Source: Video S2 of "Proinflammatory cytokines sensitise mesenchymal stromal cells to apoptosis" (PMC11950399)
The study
The authors culture human mesenchymal stromal cells (MSCs), expose them to different cell-death stimuli, and test which regulated death pathways operate in them and how pre-exposure to inflammatory cytokines affects this.

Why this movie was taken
It is one of a pair of live recordings comparing parental MSCs with MSCs genetically deficient in BAK and BAX (BKX-MSCs), two effector proteins of the mitochondrial pathway of apoptosis. This one shows the BKX-MSCs. They are in medium containing a cocktail of BH3 mimetic drugs, small molecules that inhibit the pro-survival proteins BCL-2, BCL-XL and MCL-1. It is a single greyscale, transmitted-light-type view with no fluorescent marker visible in the frames supplied. Cells were imaged with a 63x objective on a spinning disk microscope at 37 °C, 5% CO2. The printed clock runs from 0 to 240 min over 81 frames, so about 3 min per frame if evenly spaced. A scale bar is drawn; its length is not stated.

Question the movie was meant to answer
What, if anything, happens to the shape and integrity of cells lacking BAK and BAX during 4 h in the drugs?

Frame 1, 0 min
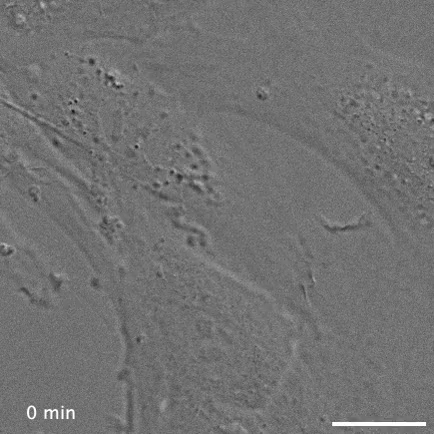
These mesenchymal stromal cells are flat, adherent, fibroblast-like cells, held spread by actin stress fibres pulling on adhesions to the substrate. Like other cells, they are known to keep BAK and BAX in check with BCL-2, BCL-XL and MCL-1. BH3 mimetics occupy the groove these guardians use to bind their pro-death relatives. In normal cells, blocking all three lets BAK and BAX assemble pores in the outer mitochondrial membrane. Cytochrome c then escapes, caspase-9 and caspase-3 are activated, and caspase-cleaved ROCK1 drives the actomyosin contraction that rounds and blebs the cell. These cells lack both pore formers, so the recording asks whether the drugs can damage them by any other route.

At the start of the clock the cells are intact and well attached. Several overlap, their sheets so thin that they barely bend the transmitted light, with long smooth margins and a taut, straight process or edge. Granules and small vesicles, probably lysosomes, endosomes or lipid droplets, cluster in the thicker cell centres and leave the periphery clear. No cell is rounded, shrunken or blebbing; the few small isolated bodies could be debris. Without a label, the state of the mitochondria and caspases cannot be read, and how long the drugs have already been present is not stated.

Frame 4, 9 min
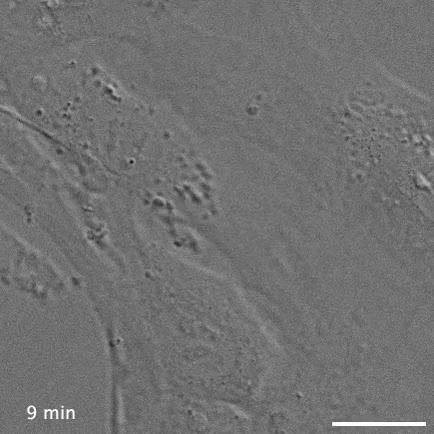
The cells go on behaving as living, motile fibroblasts: over these nine minutes they remodel their edges and move organelles, but do not begin to die. Short, curved folds on the thin sheets beside the granular cell flatten and vanish within about six minutes. They were probably membrane ruffles, which Rac-driven actin polymerisation typically raises and which collapse as the actin disassembles. At the margin by the bare area, small irregular bodies sprout into a ruffle and then merge into a broader, granular lobe, so they are better read as active cell edge than as the debris suggested earlier.

Granules shuffle within their clusters but stay grouped near the cell centres, consistent with motor-driven transport, which needs ATP. A long curved border that arches from the granular cell to the far granular cell fades, as the overlapping sheet there thins or flattens, or through a small focus shift; which cell it belongs to is unclear. No cell rounds or blebs, though nine minutes is too soon to credit the missing BAK and BAX.

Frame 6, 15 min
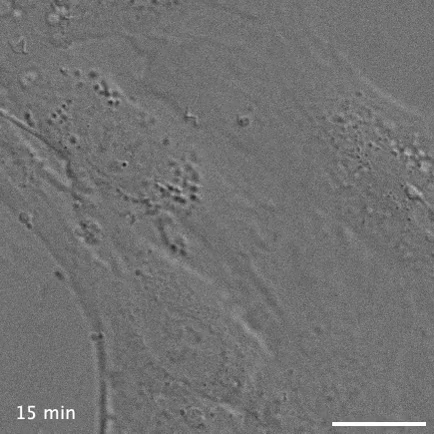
The cells keep cycling their edges, and one protrusion is now given up while the rest of the cell sheet stays attached. The granular lobe beside the bare area shrinks slightly by 12 min and is gone by 15 min, leaving a smooth, concave margin. The lobe probably lost its adhesions and was pulled back by myosin, or it belonged to a neighbour that withdrew out of view. Either way, its loss supports the earlier reading of active cell edge. The margin shows no blebs, and the tall, straight edge below it stays taut, so this looks like local retraction rather than the whole-cell contraction of apoptosis.

Small angular folds appear on the thin sheets between 12 and 15 min, possibly new ruffles, though debris settling on the cells could look similar. In the granular cell, organelles rearrange into tighter rows and arcs yet stay clustered around a broad probable nucleus, as expected if transport continues. None of this shows a drug effect so far.

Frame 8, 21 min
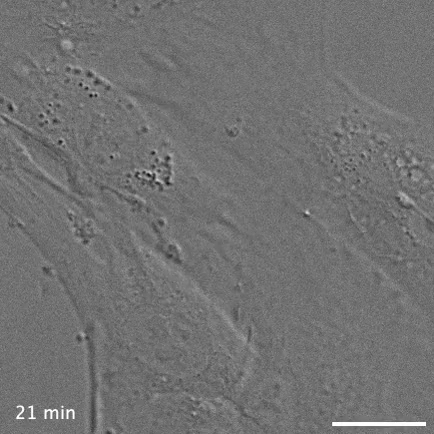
The cells keep reorganising their surfaces and contents without any sign of collapse. The angular folds that appeared on the thin sheets by 15 min are gone by 18 min, which favours short-lived ruffles over settled debris. New short, thin folds rise beside the long margin of the lower cell by 18 min, and have changed position by 21 min, so actin assembly and disassembly probably continue.

In the granular cell, the largest organelle cluster tightens and moves toward the neighbouring overlapped cells, further than the slight drift of the whole field. Motor-driven transport or traction within the cell could do this.

The long margin of the lower cell and an edge beside the far granular cell stand out more, possibly because tension thickens them, although sharper focus on the granules may contribute. The straight edge by the bare area shifts only about as much as the field and stays taut. The cells remain spread, without blebs, so there is still no visible drug-induced damage.

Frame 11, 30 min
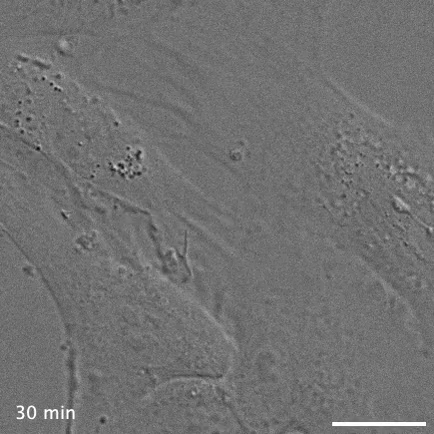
The granular cell and its neighbours beside the bare area are now shifting together while staying attached. Over nine minutes they move the same way, toward the bare area, while the far granular cell hardly moves, so this is more than field drift. The granular cell's organelles travel further than the neighbours' edges, and its groups spread slightly apart, so it is probably migrating or being stretched by actomyosin traction. Long, parallel lines along its thin sheet, clearest at 30 min, could be stress fibres or tension folds.

Protrusion continues alongside this: the irregular bodies between the granular and lower cells give way to a thinner, more continuous edge, and a forked spike rises within the last three minutes, probably a fold or filopodium-like projection built on actin. A sharp crease forms by 24 min where the lower cell meets its neighbour and persists, unlike the earlier brief ruffles, suggesting a thickened or overlapping border.

No cell rounds, blebs or shrinks, so the movement argues against early collapse.

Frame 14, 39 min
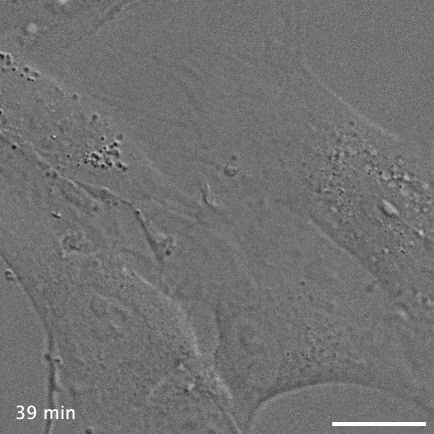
The cells are now redrawing their borders quickly, with retraction outpacing new protrusion, but none is collapsing. Between 30 and 33 min a concave margin enters below the far granular cell and its overlapping neighbour. It is uneven at first, then slows and smooths into an arc by 39 min. This shape fits a sheet losing adhesions and being pulled taut by myosin between those that hold.

The lower cell's rounded margin also moves back, further than the granular cell's organelles and the straight edge. Its probable nucleus travels almost as far, about a third of the scale-bar length in nine minutes, so the whole cell body is migrating toward the bare area rather than just withdrawing an edge. Its sharp crease softens from 33 min and is replaced by small irregular bodies, so it was probably a temporary fold rather than a stable thickened border. The forked spike is gone by 33 min and its ruffle narrows, while a small fold rises nearby by 39 min.

There are no blebs and no rounding, and probable nuclear outlines in the lower and neighbouring cells stay broad. Ordinary migration explains this, though a mild drug effect on adhesion cannot be excluded.

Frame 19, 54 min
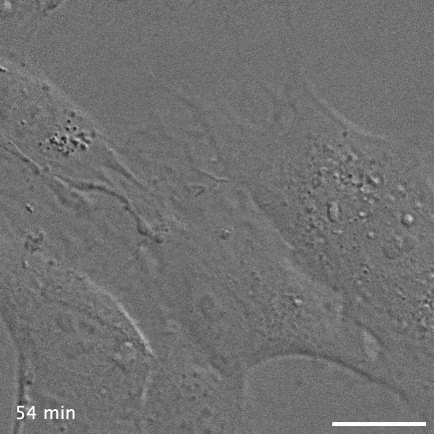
The cells are still migrating, and the lower cell is pulling free of its neighbour. By 45 min its border has broken into small folds, and a hooked ruffle trails from the tip. By 54 min the rounded margin has drawn into a taut, narrow edge ending in a sharp corner. Myosin pulling between the remaining adhesions, while actin at the front disassembles, would give this shape. A few small vesicles stay behind the corner throughout; they could be macropinosomes from collapsed ruffles, but this is a guess.

The far granular cell, which had hardly moved before, now carries its granules about half a scale-bar length toward its neighbours. Its outer margin stays nearly in place and bows inward, so field drift alone cannot explain this. On the thin central cell, a small round body beside a brief ruffle is swept rearward toward the probable nucleus between 45 and 54 min, about 0.7 scale-bar lengths, while the nucleus barely moves. That fits a particle on the upper surface riding the rearward actin flow, as beads do on fibroblasts [PMC5299216].

The cells remain spread, without blebs or visibly shrunken nuclei, so adhesion and contractility still look locally controlled, with no apoptotic collapse.

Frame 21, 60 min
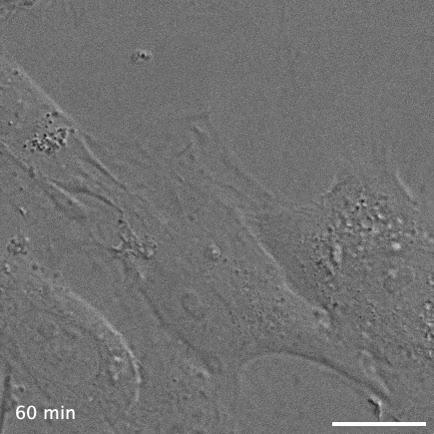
The far granular cell has let go of its outer margin and recoiled, the largest shape change so far. Its edge had bowed inward under tension until 54 min. By 57 min the thin sheet there has withdrawn a long way, carrying granules, large vesicles and the probable nucleus inward; the vesicles jump about a third of the scale-bar length in that step and only a third as far in the next, to 60 min. That fast-then-slow course fits adhesions failing and prestressed actomyosin shortening, as in the release of a migrating cell's tail. Thin strands outside the new margin are probably retraction fibres on remaining adhesions.

The recoil crowds the granules, but the nuclear outline stays broad and no blebs appear, so whole-cell apoptotic contraction is not evident; a drug effect on adhesion remains possible.

The lower cell's sharp corner rounds off again as a ring-shaped vesicle, possibly a macropinosome, shows among the small bodies behind it at 57 min and is replaced by smaller bright bodies. The ridge between it and the granular cell loosens at its tip into a tangle of folds.

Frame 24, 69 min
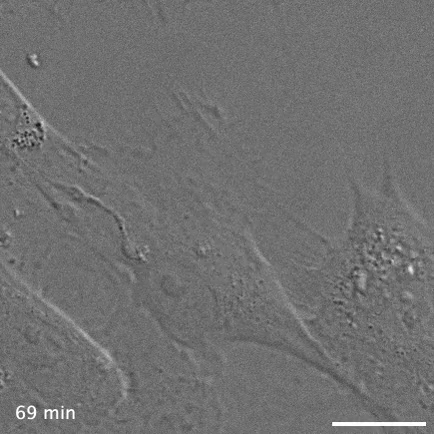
The far granular cell has slowed after its fast recoil and is now pulling in gradually. Its granules still retreat, and what remains of its outer edge narrows into two pointed corners with a concave rim between them by 69 min. This suggests that a few adhesions still hold while actomyosin shortens the sheet, so the recoil has not become whole-cell rounding.

The central cell tapers into a straight, tail-like process as its long border tightens and the concave margin below draws closer. It still raises short-lived folds at the opposite end, consistent with ordinary polarised migration. Its probable nucleus, clearest at 63 min, is broad with an intact-looking nucleolus.

The lower cell's curved margin straightens between the small corner adhesions that probably anchor it, and most of the vesicles behind the corner fade. The tangle beside the granular cell compacts into a knot on a continuous beaded ridge.

No blebbing appears; altered adhesion under the drugs remains possible.

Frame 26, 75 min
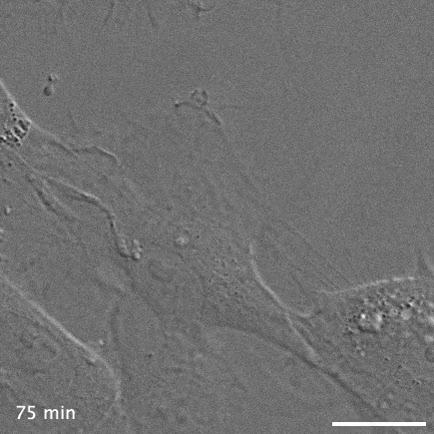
The far granular cell is recoiling a second time, in two steps as its remaining anchors fail one after the other. Its granules pull in by about a fifth of the scale-bar length in each three-minute step, roughly twice the step before. By 72 min the farther of the two pointed corners has collapsed into a short ragged edge, while the corner facing the central cell is drawn out into a spike; by 75 min that has gone too. A long, taut, slightly beaded margin is left, with the granules packed just behind it and a fine spike still holding farther along. This stepwise course fits a few anchors bearing actomyosin tension and then yielding. Fine parallel strands across the vacated area are probably retraction fibres. The border with the central cell also bends into a smooth, hooked arc as the gap between them opens.

The central cell keeps its opposite end active: scattered folds curl into a looped ruffle, possibly a forming macropinocytic cup. The granular cell's beaded ridge and knot persist, while its granules move outward beyond the slight field drift.

The recoiling cell remains unblebbed, and its neighbours stay spread. Repeated detachment is compatible with migration, but could also reflect weakened adhesion.

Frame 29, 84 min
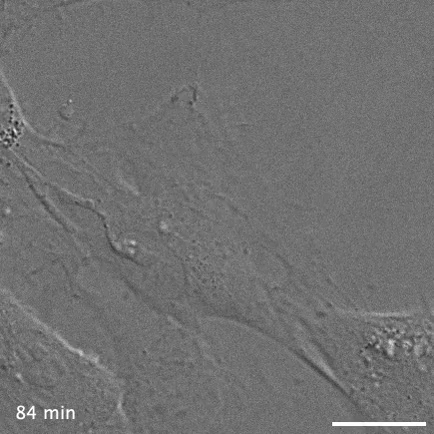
The central cell is probably spreading into the space the far granular cell vacated. A small ruffle rises beyond its hooked border at 78 min as the border begins to dim; the border is barely visible at 81 min, and by 84 min a faint, streaked sheet lies there instead. This fits an actin-driven lamella flattening the old edge, though retraction strands already lying there or a focus change could contribute.

Meanwhile its granules and the bright spot near its centre shift away from the tail, which thickens into a spindle-shaped ridge. Body movement with the tail still anchored would produce this. At the opposite end, the looped ruffle breaks into scattered folds at 78 min, largely disappears by 81 min, and gives way to a smaller loop.

The far granular cell retreats more gradually now, its margin and granules moving together. The granular cell's upper ridge shortens while its knot persists, and the lower cell's edge briefly gathers small bodies at 81 min.

Continued protrusion and transport argue against shutdown, and no cell blebs or rounds up.

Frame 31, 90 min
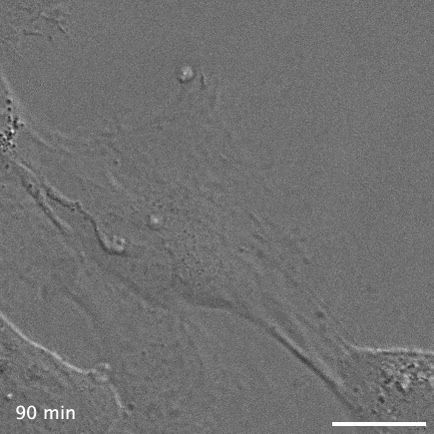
The far granular cell is recoiling again: its margin and granules shift modestly by 87 min, then pull back much further by 90 min. This fits another set of adhesions yielding to actomyosin tension, so the gradual retreat I described was only a pause. Its margin is now smooth and taut, with strands still linking it toward the central cell.

The lower cell also withdraws, mostly before 87 min, and its beaded edge smooths as looped folds gather at the tip.

The central cell drives its front the other way. Its small loop broadens into a long ruffle along the front at 87 min and largely flattens by 90 min, as a cycle of actin assembly and collapse would. Its body and granules shift slightly forward while the tail straightens.

A small round body beside that front moves across cell and bare area faster than any cell, so it is probably floating debris rather than a bleb. No cell visibly blebs or rounds up; weakened adhesion remains possible.

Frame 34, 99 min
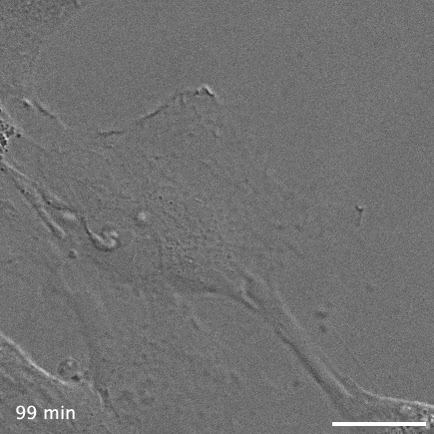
The far granular cell keeps shortening after the last release, but now by relaxation: its margin and granules withdraw quickly by 93 min and then slow with each step to 99 min. As it pulls away, the strands toward the central cell draw together into a single thick stalk. Actomyosin tension could bundle a shared, still-anchored process this way, with the central cell's own side margin pulling in as well.

The central cell's front ruffles strongly at 93 and 96 min, then falls back into a low, scalloped edge by 99 min, so this protrusion failed to gain ground. Actin assembly without lasting new adhesion would explain it.

At the lower cell's corner, the looped folds become a rounded, granule-containing body by 99 min as the margin retracts. It could be a ruffle closing into a macropinocytic cup, adherent debris or, less likely, a bleb. It is single, and the cells in view remain spread, so apoptotic collapse is not evident.

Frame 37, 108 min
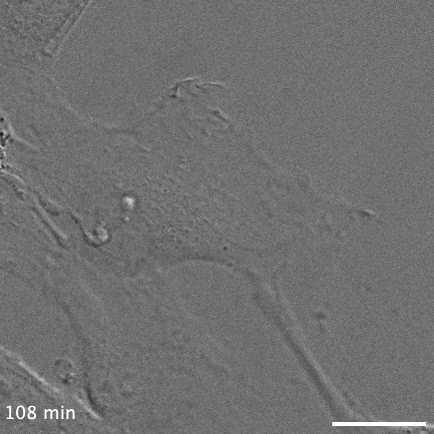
The far granular cell keeps withdrawing, but by less in each step, and its margin has almost left the view by 108 min. The stalk linking it to the central cell stretches, and the knot at its base smooths out by 105 min. The central cell's lower margin rises into a tight arch, as expected if actomyosin shortens a sheet between adhesions that still hold.

The central cell's front meanwhile settles into a smooth bay by 105 min, then raises fresh curled folds by 108 min. A faint side margin now reaches a small pointed fold over the bare area, probably a thin lamella. Near its granules, the small bright body that was carried to the nuclear region earlier suddenly lies out as a slightly bent rod, about a third of the scale-bar length, at 102 and 105 min, and looks compact again at 108 min. An elongated particle or short chain stuck to the cell and tipping over would do this; a deforming vacuole is less likely, because it would have to stretch several-fold within one three-minute step.

The lower cell's edge draws back while the rounded body at its corner stays put and changes internally without multiplying. That makes a bleb less likely and favours adherent debris or a remnant left behind. No cell shows apoptotic blebbing or rounding.

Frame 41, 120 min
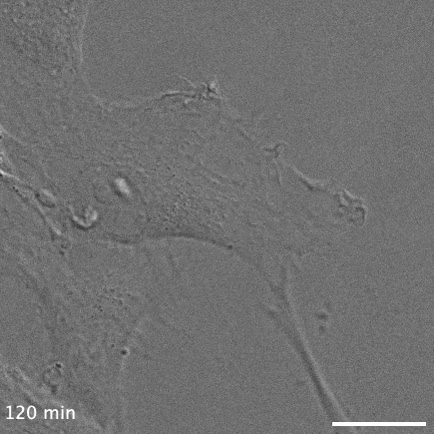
The cells are now pulling free on one side and protruding on the other. The neighbour below the central cell, recognisable by its own probable nucleus, keeps a thin sheet stretched far over the bare area beneath the central cell's arch until 114 min; by 117 min the sheet has recoiled abruptly, leaving fine strands that are probably retraction fibres. Granules become visible in the shortened sheet, as expected if it thickens or draws its interior inward. By 120 min the central cell's tight arch has opened into a shallower margin, probably because its anchors beside that sheet also yielded to actomyosin tension. The long stalk still holds.

The central cell's side margin, faint at 108 min, raises folds along its length, and its pointed tip becomes a looped ruffle. Its granules, which had been moving away from the stalk for over half an hour, come to a stop. Renewed actin assembly on this side may be shifting the balance of pull. The cell at the upper border also spreads outward as its thick, straight edge thins.

The bright body near the central granules becomes two-lobed, then elongated, as expected of a turning doublet or short rod. No blebbing or whole-cell rounding appears, though weakened adhesion remains possible.

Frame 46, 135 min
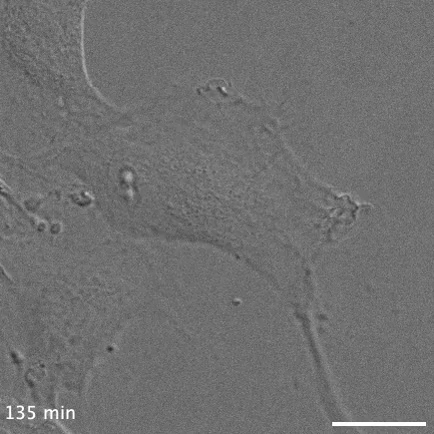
The central cell keeps its front in place by constantly rebuilding it, and its body begins to follow. Ruffles along the outer margin rise, scatter and flatten within single three-minute steps, while the pointed tip turns from a loop into an angular fold at 129 min, a small ring at 132 min and a spiked tangle by 135 min. Such turnover fits continuing actin assembly, which needs ATP. The granules, which had moved away from the stalk until about 114 min, now shift toward that tip by about a fifth of the scale-bar length: the cell has reversed its direction. The base of the long stalk shifts the same way and its fork closes up, probably as anchors on the arch side yield and tension redirects.

The upper cell's margin becomes a taut, smooth arc by 126 min and holds the ground it gained.

Beside the central cell, the ridge to the knot thins and breaks up, and two round beads persist below from 126 min. They could be remnants of a retracting process; small blebs are possible, but they do not multiply. The bright body alternates between round and two-lobed, perhaps a pair of particles turning on the cell surface. No cell rounds up or collapses.

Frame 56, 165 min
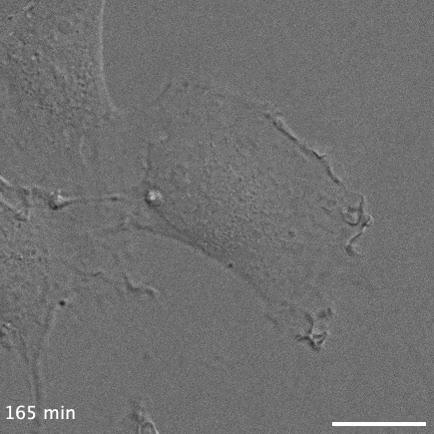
The central cell has cut its last long tether and turned the stump into a new protrusion. The stalk narrows but holds to 144 min; by 147 min it has gone, leaving a ragged stub that spreads into a ruffled corner by 165 min. Probably its anchor failed or the stalk broke under actomyosin tension, freeing membrane and actin for new growth.

The front keeps ruffling, ending with one long fold, while the body and granules move toward it by about 0.4 scale-bar lengths. The rear peels from its neighbours, leaving fine strands toward the upper cell and a straight thread to the knot, as in a migrating cell. The bright body travels with this rear while still changing its outline, so it is attached to the cell rather than loose.

The neighbour below raises folds from 156 min where the central cell is leaving, probably a lamella entering the space. A ruffled tip also enters view from outside, perhaps the far granular cell returning. The two beads do not persist as a pair, which weakens the bleb reading. Thirty minutes of coordinated migration shows no apoptotic collapse.

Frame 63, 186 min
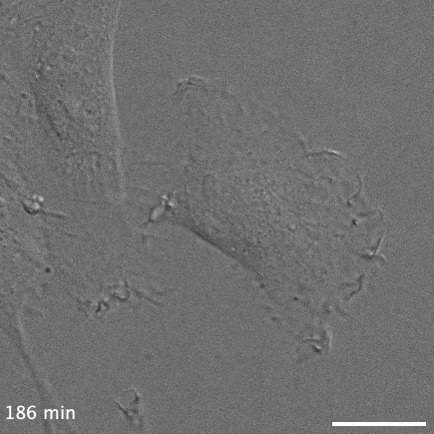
The central cell has completed its break from its neighbours and is now polarised: it trails a tapered rear while ruffling around most of its front, and its granules advance by about another third of the scale-bar length. The thread to the knot shortens between 168 and 174 min and ends as a stub on the knot side, probably because its attachment failed and tension pulled it back. Fine parallel strands then span the widening gap to the upper cell, consistent with retraction fibres. The bright body stays at the rear and lengthens into a lobed cluster from 180 min, as if the attached particles and some membrane around them were being drawn out.

At the front, the long fold breaks into separate short ruffles, with a new one at the upper corner by 180 min, and the edge gains a little ground. The upper cell's margin lengthens and straightens as the central cell peels away; ring-shaped outlines near its end, possibly macropinosomes, come and go.

The neighbour below and the cell entering from outside ruffle without lasting advance, which weakens the space-filling idea. After three hours, continued actin turnover and no apoptotic blebbing argue against collapse.

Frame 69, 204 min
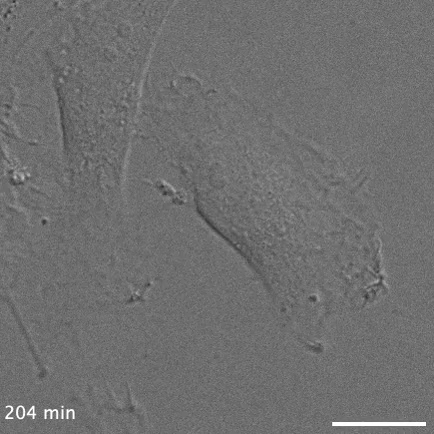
The central cell draws in its rear and leaves an appendage behind, while its body has stopped advancing: the granules stay within a few hundredths of the scale-bar length of their place. The lobed cluster is drawn onto a narrow neck by 195 min, then stays put as the rear margin withdraws into a smooth, taut arc; a fine strand also runs from it toward the upper cell. This cluster grew from the bright body that has ridden on this cell throughout, so it is probably attached particles with some membrane stretched around them, now held by retraction strands. At the front, separate ruffles join into a nearly continuous rim by 195 min and gather at one corner by 204 min, with little ground gained. The cell's other corner spreads back toward the upper cell and by 201 min meets its margin, so the separation was not final.

The upper cell swings that margin outward while its granules follow and its opposite edge sharpens, probably through traction and peeling from neighbours. The long straight process beside the neighbour below shortens abruptly between 201 and 204 min, ending in a small bulb, as a failed anchor would allow.

These are still local releases: no cell rounds up or blebs widely.

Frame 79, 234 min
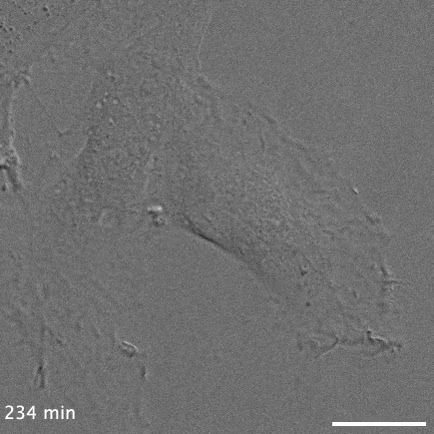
The upper cell moves onto the central cell and then slides along it. Its granules travel about 0.4 scale-bar lengths toward that neighbour until 219 min, then turn and run parallel to the shared border toward the central cell's rear. The margin between them breaks up and fades until by 234 min the two sheets appear to overlap or lie in close contact. On its opposite side the gap to the next cells widens, crossed by a fine beaded strand that is probably a retraction fibre, while the facing margin there draws into a taut edge.

The central cell ruffles along its front throughout, yet its granules keep their place. The corner where its stalk once attached, still narrow at 225 min, broadens into a ruffled lobe by 228 min, so actin assembly can still open a new protrusion. The remnant at its rear compacts by 219 min, then moves off in the same direction as the upper cell's granules, so that cell may be dragging or pushing it.

The neighbour's straight process gives way to a flat sheet with small folds, consistent with respreading. Nearly four hours in, these cells still move and ruffle without widespread blebbing or rounding, as expected if BAK and BAX are needed for the drugs to kill.

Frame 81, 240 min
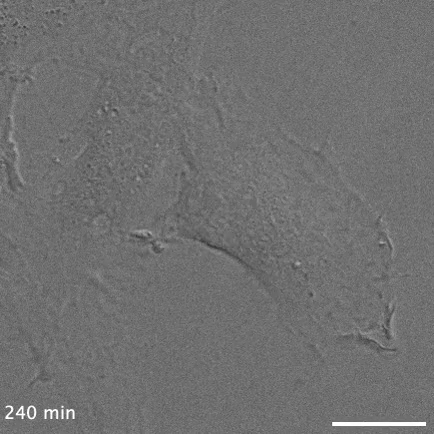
The central cell has stopped pulling in its rear, which now spreads back over the bare area. Its rear margin and the attached remnant shift the same way in both three-minute steps, the remnant by about a quarter of the scale-bar length in all, while granules in both adjoining cells move much less, so field drift cannot explain it. By 240 min a thin process joins the margin to the remnant, which supports a tether. Falling rear tension, or the upper cell's sheet pushing from behind, could allow this.

An irregular border now shows within the contact zone between these two cells, probably a fold or the edge of an overlapping sheet. At the front, ruffles gather at one corner, curl by 237 min and become an angular fold by 240 min. The neighbour's ring-shaped fold collapses by 237 min.

After four hours these cells stay spread, granule-rich and able to remodel their edges, without widespread blebbing or rounding. In the companion recording, parental cells in the same drugs shrink, round and bleb within 24 to 33 min. The difference is what is expected if the drugs need BAK and BAX to kill. Mitochondria and caspases remain unseen, and later death or subtler effects cannot be excluded.

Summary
These mesenchymal stromal cells stay spread by balancing actin-driven protrusion against actomyosin tension on substrate adhesions. BH3 mimetics block BCL-2, BCL-XL and MCL-1, which normally frees BAK and BAX to permeabilise mitochondria; these cells lack both. At 0 min they are flat and overlapping, with granules grouped near their centres. To 54 min they ruffle, move organelles and migrate, opening a concave margin by 39 min. The far granular cell then recoils in steps (57, 72–75 and 90–93 min), probably as adhesions fail, and has nearly left the view by 108 min. The neighbour below snaps back a thin sheet by 117 min. The central cell ruffles repeatedly, reverses its direction at about 114–120 min, loses its long stalk between 144 and 147 min, and breaks from its neighbours by 186 min. Its body then stays put while it draws in its rear, leaving a tethered appendage by 204 min, and the upper cell meets or overlaps it by 234 min. At 240 min the cells remain spread and ruffling.

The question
The movie answers the question clearly for shape, but only partly for integrity. Over 4 h the cells change outline repeatedly, yet those in view keep spread bodies and active edges, without whole-cell rounding or widespread blebbing. The 0, 135 and 240 min frames show this best; the recoils are the largest changes, but remain local and are followed by continued ruffling in neighbours. The parental recording gives the contrast: cells are flat at 18 min, one is rounded and blebbing by 24 min and a second by 30–33 min, and the one that stays in view is still shrunken at 240 min. Four hours is therefore ample for these drugs to act. Continued remodelling argues against gross membrane failure, but no dye tests permeability here, and mitochondria and caspases are unseen. Few cells are sampled, and those that left view cannot be followed. In earlier work BKX-MSCs were enriched by repeated BH3-mimetic selection after gene editing [PMC8586224]; if this line was made likewise, other acquired resistance could add to the loss of BAK and BAX.

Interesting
First, the far granular cell recoils in bursts separated by slower retreat. Groups of adhesions may fail together under tension, through normal migration or a drug effect on adhesion. I am fairly confident of the steps, but not the cause. Paxillin imaging, traction microscopy and vehicle-treated BKX cells would test it.

Second, the central cell ruffles strongly whether or not it moves: its front gains little at 93–99 min, its body travels about one scale-bar length between 120 and 186 min, and then it stays in place to 240 min with ruffling unabated. Actin may assemble without lasting adhesion, and some ruffles may close into macropinosomes. The turnover is clear; macropinocytosis is a guess. Labelled actin and fluorescent dextran uptake, with and without drugs, would test both.

Third, the appendage at the central cell's rear seems to begin as a small round body present on its thin sheet from the start. It is swept to the nuclear region at 45–54 min, lies out as a short rod at 102 min, ends up at the rear and is drawn onto a neck by 195 min. Particles bound to a fibroblast's surface ride rearward actin flow in this way [PMC5299216]. I am fairly confident that it is one attached object, but unsure whether it is debris, a cell fragment or partly the cell's own membrane. Membrane dye, added beads and electron microscopy would distinguish these.

